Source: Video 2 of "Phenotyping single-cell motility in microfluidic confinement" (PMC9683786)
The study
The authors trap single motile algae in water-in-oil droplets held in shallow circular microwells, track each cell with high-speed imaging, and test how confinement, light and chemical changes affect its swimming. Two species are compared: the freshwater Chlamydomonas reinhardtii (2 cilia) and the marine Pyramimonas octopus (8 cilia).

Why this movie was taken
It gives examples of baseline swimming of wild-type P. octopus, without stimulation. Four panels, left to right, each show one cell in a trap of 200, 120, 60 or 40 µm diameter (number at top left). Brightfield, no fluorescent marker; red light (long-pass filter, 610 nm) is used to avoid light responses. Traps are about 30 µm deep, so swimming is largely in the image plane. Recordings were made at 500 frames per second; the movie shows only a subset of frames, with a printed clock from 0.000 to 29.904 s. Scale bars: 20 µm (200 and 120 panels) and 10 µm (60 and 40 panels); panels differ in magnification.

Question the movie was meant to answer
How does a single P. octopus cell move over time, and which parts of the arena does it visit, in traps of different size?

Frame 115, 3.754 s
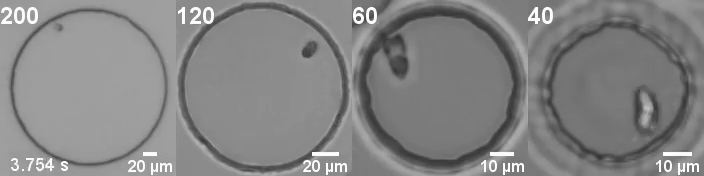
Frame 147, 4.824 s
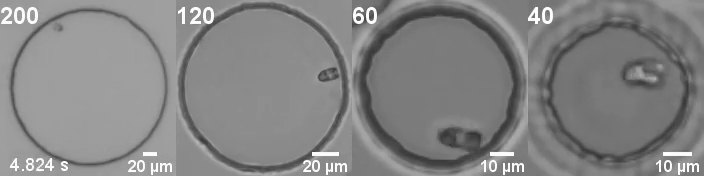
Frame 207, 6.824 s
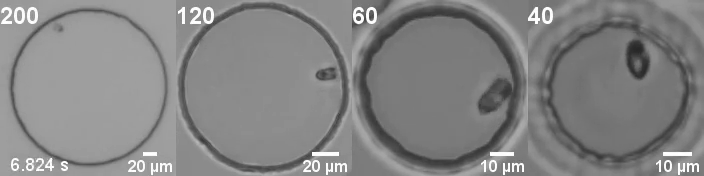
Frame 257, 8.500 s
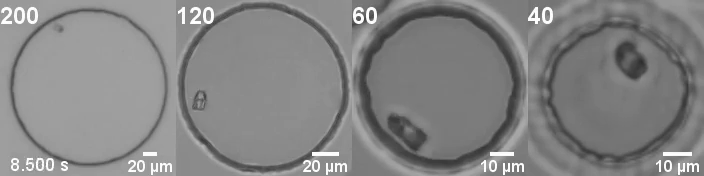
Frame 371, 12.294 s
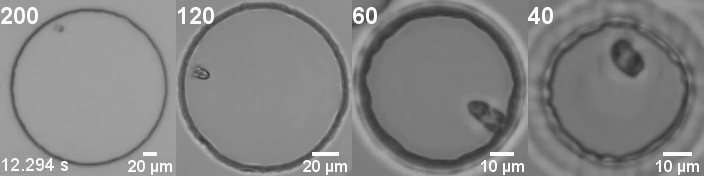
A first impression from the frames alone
Cells stop again at places they used before: three of four final resting sites nearly coincide with an earlier long stop. Seen, by approximate reading of the sampled frames: the 200 µm cell rests at the upper-left wall from about 2.1 to 18 s, runs in both directions, and parks from about 26.5 s within a few µm of that spot, although the wall is roughly 600 µm around. Its shorter stop near 20.4-21.8 s is in the same sector but tens of µm away. The 60 µm cell stops at the bottom wall from about 16.1 to 21.0 s, runs more than one lap, and stops from about 24.35 s within about 2-3 µm of the same place and in nearly the same posture. The 40 µm cell's stops at about 7.2-14.7 s and after about 24 s both lie below the top wall within a few µm, with different body angles. The 120 µm cell is pinned at 9.2-11.0 s about 5 µm from its 4.6-8.1 s stop, but its final stop is elsewhere. Inference: stopping may be site-dependent, through a wall irregularity, a floor or ceiling feature, residue left by the cell, or a local chemical difference. Chance is a real alternative, above all in the two small traps, and the pattern was picked out after the fact.

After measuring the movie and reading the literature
Algae re-using stop sites: mostly compatible with coincidence
Three of four trapped algae made their last stop within a few micrometres of an earlier one, but only one of the four, in the largest trap, came back more closely than random stopping near the wall would readily give, and why it did so was not tested.

Pyramimonas octopus swims in bursts and then rests, often for many seconds. The first reader noticed that cells ended the movie near places they had used before, and wondered whether certain sites make them stop.

What cannot be tested should come first. Each cell gives only 3-8 stops, no second cell enters the same well, and depth and chemistry are invisible. So neither chance nor a special site can be proved here.

The positions are right. I tracked all cells and measured stops. In 3 of 4 the last rest lies within a few µm of an earlier one: it begins 1.2 µm from the start of the first rest in the 200 µm trap, 2.2-2.7 µm from the previous rest in the 60, and 1.6-6.1 µm from an earlier rest in the 40. The 120 µm cell repeats one site but ends elsewhere. Image shift is at most 0.05 px, and the test recovers an imposed shift. Body axis agrees in the 60 trap, but mean axes differ in the 200 and 40.

The meaning is weaker. With each rest kept at its radius but given a random angle, a last stop this close occurs in 0.7% of trials for the 200, 11% for the 60, 39% for the 40 and 63% for the 120. So 1 of 4 cells stands out. All four together give about 0.03, the other three 0.2-0.3; twelve stop definitions and random run lengths agree. The pattern was chosen after viewing.

Evidence on a special site is mixed. The 60 µm cell passed its repeated angle at the wall 7 times without stopping and stopped 2 times. Its edge is ordinary there, and no clear mark appears. But the 200 µm cell came along the wall to its site twice and stopped both times, site patches varied slightly more than controls, and long rests alone bring the 40 µm trap to 0.045-0.14.

In Video 4 one cell's four stops include no return after an excursion, thin evidence. The paper shows near-wall patches and tangles at many rim places, but also slow cells at many radii, which weakens a purely wall-side picture. It does not test return to a site, nor does PMC7616082 in the passages read.

I conclude that the near-coincidences are real, that chance is compatible with 3 of 4 cells and is my preferred reading (about 70%), and that site-dependent stopping is open for one event in one cell. The authors' full tracks could settle it.

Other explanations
1. Fixed feature of the well or droplet edge (about 12%). For: the 200 µm cell came along the wall to the 115° site twice, in the same direction, and stopped 2 of 2 times. Against: 7 wall passes without a stop at the 60 µm site; edge deviation there 0.01-0.04 µm against SD 0.41. In the 200 trap the edge value is about -1.2 µm (67-68th percentile), but overprinted text spoils that profile, so this test is weak; the visible kink is elsewhere. Floor and ceiling are not visible: untested.
2. Residue or local chemistry (about 9%). For: both tight returns follow rests of 4.7-15.7 s; the site-against-control difference is slightly larger at the sites (200: SD 1.12 against 0.81-1.03; 60: SD 0.42 against 0.27-0.33, mean 0.24 against 0.05-0.23 grey levels). Against: these differences are tiny, patches were few and no clear mark is seen; the 60 µm cell passed its site twice after resting there before it stopped again. Invisible residue: untested.
3. Stereotyped run length (about 7%). For: 3.02 laps before the 60 µm return; net 1.08 turns before the 200 µm last stop. Against: other runs vary (60: 3.53 and 2.78 laps net; 200 path 0.95 and 1.70 laps); a random-run-length null gives the same picture as random angles. Only 2-3 runs per cell, so not excluded.
4. Artefact: drift, splice or frozen frames (about 2%). Against: shift at most 0.05 px with a working positive control, even clock steps, cells moving between stops.

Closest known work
Nearest: PMC9683786 (source, opened). Same cells and traps; plots near-wall, patchy occupancy and stop rates. Differs: no test of return to a site by one cell. Left as new: only the measured distances between successive stops in four cells and their comparison with chance.
PMC7616082 (opened, passages): P. octopus run-stop-shock gait, stops of order 10 s, contact-induced shocks, Markov model supported by waiting times. No stop position or return in the passages read.
PMC7582954 (opened, passages): Dunaliella adheres to glass by its flagella and can self-detach; no return to a site in the passages read.
PMC7759384 (not opened, abstract in search): flagellar adhesion in Chlamydomonas; relevant only if stops are adhesion, which was not tested.
Six searches gave nothing closer.

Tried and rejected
Edge shape against stop angle: failed on a code error, rerun; nothing unusual, but text spoils parts of the profiles.
Visible residue: no clear mark, although site variability was slightly above controls.
Masked drift test: gave 0.00, but with a true 1 px shift it returned as little as 0.25 px, so it is rejected; the unmasked test with positive control replaces it.
Similar posture in the 200 trap: my first draft said similar; mean axes differ by about 42°, so kept only for landing, by eye.
Twelve stop definitions and a run-length null: conclusion unchanged.
Null limits: post hoc, few stops, traps treated as independent; radius fixed at the observed values.
Not measured: depth, adhesion, chemistry.

